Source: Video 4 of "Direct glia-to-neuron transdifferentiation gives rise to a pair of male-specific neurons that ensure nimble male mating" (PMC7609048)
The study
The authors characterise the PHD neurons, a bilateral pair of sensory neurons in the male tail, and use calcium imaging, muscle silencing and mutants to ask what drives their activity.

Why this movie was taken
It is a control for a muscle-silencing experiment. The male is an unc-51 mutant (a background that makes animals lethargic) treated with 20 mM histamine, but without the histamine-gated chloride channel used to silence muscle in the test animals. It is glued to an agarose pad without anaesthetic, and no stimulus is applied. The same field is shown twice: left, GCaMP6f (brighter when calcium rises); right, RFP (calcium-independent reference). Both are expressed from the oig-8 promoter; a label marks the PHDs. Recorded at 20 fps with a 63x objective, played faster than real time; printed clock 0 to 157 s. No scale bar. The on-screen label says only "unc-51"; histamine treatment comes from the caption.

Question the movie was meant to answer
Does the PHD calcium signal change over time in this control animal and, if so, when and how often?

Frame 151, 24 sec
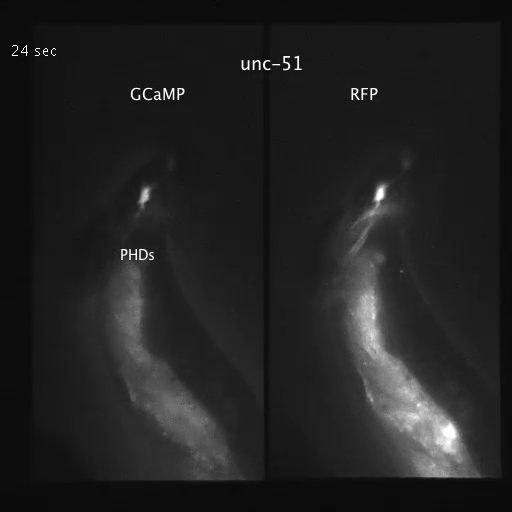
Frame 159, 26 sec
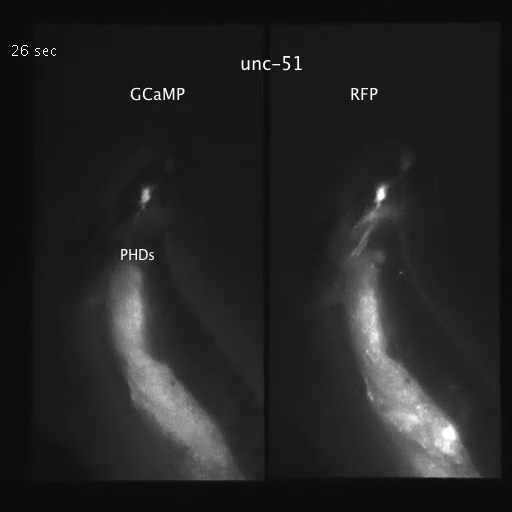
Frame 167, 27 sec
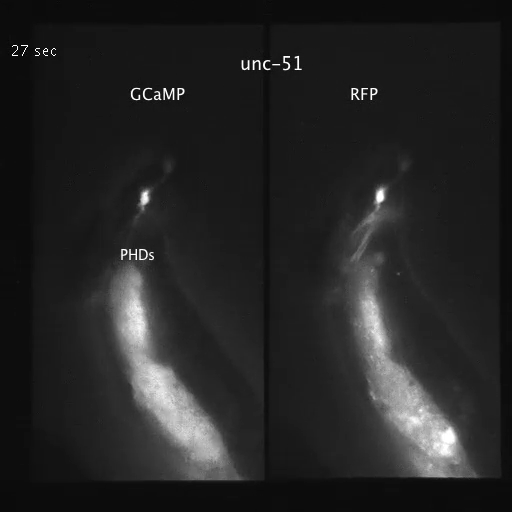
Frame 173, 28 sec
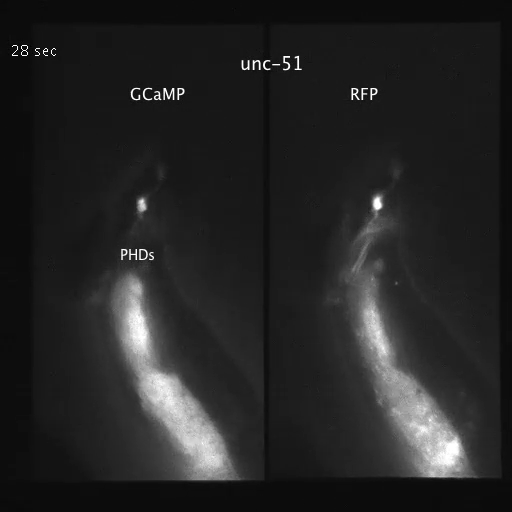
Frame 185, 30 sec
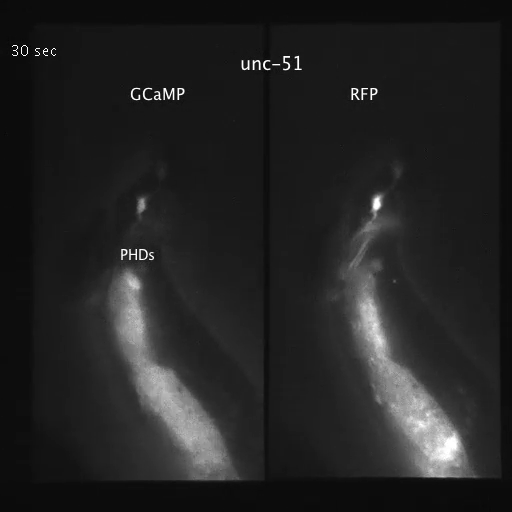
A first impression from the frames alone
PHD calcium rises accompany both full gut calcium spikes and their posterior contractions. Frames: the tube shows two full GCaMP spikes (peaks near 28 and 93 s). Each comes with a bodyward shift of the tail lasting about 3 s and a PHD GCaMP rise without matching RFP. The weaker tube rises between 54 and 90 s bring neither a contraction of this kind nor a PHD rise. Established: intestinal calcium spikes trigger proton release and posterior body contraction in the defecation cycle. Inference: the PHDs may sense this visceral motor programme, a role the background does not mention. The gut signal looks like an unplanned by-product of oig-8 reporter expression. Caution: there are only two full spikes in one animal, and the 27 s PHD pulse peaked just before most of the shortening, so a shared neural or gut-derived signal is possible.

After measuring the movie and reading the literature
Tail-neuron pulses near gut spikes, not locked
In this one worm both large gut calcium spikes came with calcium pulses in the male tail neurons, but 8 of 13 pulses had no gut spike, and in a second male with silenced muscles six gut calcium rises brought no pulse.

What speaks against the finding comes first. Of 13 PHD onsets in this control male, 8 have no full gut spike. In the wild-type movie, 2 of 16 gut rises have a large PHD onset within 2 s, which is chance (2.6 expected, p=0.75). In the muscle-silenced Video 2, 0 of 6 gut rises has one. The decisive genetic tests (pbo-4, pbo-5, itr-1, more animals) cannot be run here.

What is seen: the gut in Video 4 spikes fully twice, peaking at 28.0 and 93.2 s, and PHD GCaMP/RFP steps up around both (24.6, 26.6, 31.9 s; 93.5, 95.2 s) with flat soma RFP and flat local background. So the coincidence is real, 2 of 2, but with two events proximity is not significant (p=0.085). PHD stays flat during the weaker gut rises, as the reader said.

The lock to contraction fails at the first spike: two pulses precede the bodyward shift, the signal falls during it, and the third comes on re-extension. Only the 93.5 s onset coincides with a bodyward shift.

Over the whole movie, PHD rises go better with tailward movement (r=0.47). Five of 10 tailward movements are followed by an onset against 1.6 expected (p=0.005), but only 6 of 13 onsets follow one, and soma speed predicts nothing in Video 1. General tail movement is thus a partial account; a more local deformation is inferred, not seen. I put a muscle-made mechanical cause at about 50%, specific sensing of the defecation contraction at 15% and chance overlap at 22%.

Video 2 answers part of the reader's own proposed check. The measure found every injected 20% pulse, though only 26 of 100 at 10%, and a real small step at 54 s, in a gut trough. In that animal gut calcium rises without muscle contraction are therefore not accompanied by PHD pulses of the size seen here. It is one animal, and its slower gut rises may not be full spikes.

The source paper already says that restrained males move their tail and spicules with the defecation cycle and offers this as a reason to suspect proprioception. Figs 6 and 7 and Fig 6 supplement 1 show no gut signal. Touch neurons are already implicated in responses to defecation contractions in hermaphrodites, and males protract spicules after expulsion. What is left as new is small: the gut signal in these archived movies allows PHD timing to be scored against gut spikes, and in one silenced male the two dissociate.

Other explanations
(1) PHDs specifically sense the defecation contraction (reader's inference), about 15%. For: 2 of 2 full spikes; 93.5 s onset with the bodyward shift. Against: 8 of 13 onsets without spike; pulses before the contraction and falling ratio during it; Video 1 at chance (2 of 16).
(2) Gut calcium or a gut-derived chemical signal, about 5%. For: first pulse leads the steepest gut rise by 1 s; a rank correlation of PHD and gut rise rates in Video 1 is weakly positive (r=0.18-0.25, p=0.03-0.09, Pearson p=0.07-0.12). Against: 0 of 6 in Video 2 (one animal; its gut rises are slower, 7-20 s apart, may not be full spikes).
(3) Chance overlap with frequent PHD pulses, about 22%. For: p=0.085; two random times both within 1.5 s of an onset 5% of the time; Video 1 at chance. Against: pulses start within about 1 s of both spikes.
(4) Shared neural drive to muscle and PHD, about 6%. For: pulses before displacement. Against: transients persist in unc-13, though that allele is hypomorphic; electrical input not excluded.
(5) Optical artefact, about 2%: RFP and local background flat. Bleaching and saturation shape the early decline only.

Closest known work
Nearest: PMC7609048 (source, opened): names defecation-cycle and sporadic muscle movements as the candidate PHD stimulus and shows muscle dependence. Left as new: timing against the gut spikes visible in the same movies, and 0 of 6 gut rises with a PHD pulse in Video 2.
PMC12507281 (opened, passages): in nicotine-treated hermaphrodites, defecation posterior contraction is coupled to reversals through touch receptor neurons. Same: defecation contraction engaging mechanosensory neurons. Differs: sex, neurons, calcium read in AVA.
PMC5295609 (opened, passages): male defecation starts with an intestinal calcium wave; spicules protract after 41% of expulsions. No PHD recording.
PMC13013886 (opened, keyword passages; abstract): PHD senses volatile sex pheromone; no defecation or intestine passage found.
PMC9120479, PMC4657007 (abstracts only): AVL/DVB follow the intestinal pacemaker; locomotion is coupled to defecation.

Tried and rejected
Soma-to-gut distance from a check hit its search limit; its r=0.49 was discarded and replaced by soma movement. With a wider landmark, soma and visible gut move bodyward together without shortening between them, so the contraction lies mainly outside that segment. Fixed upper-gut ROI is motion-sensitive; lower gut used for spike timing. Video 2 baseline extrapolation failed after the 54 s PHD step; local slope plus injected pulses used instead. Video 3 late tracking jumps, not used. Video 1 pulses saturate, so only onsets used; its edge glow is a source separate from PHD. My first report counted Video 1 coincidences informally (2 bouts for, 4 against); the systematic count is 2 of 16 at chance. Missing tests that cannot be run here: pbo-4, pbo-5 or itr-1 males, more animals, raw 20 fps data, direct view of spicule or anal muscle.

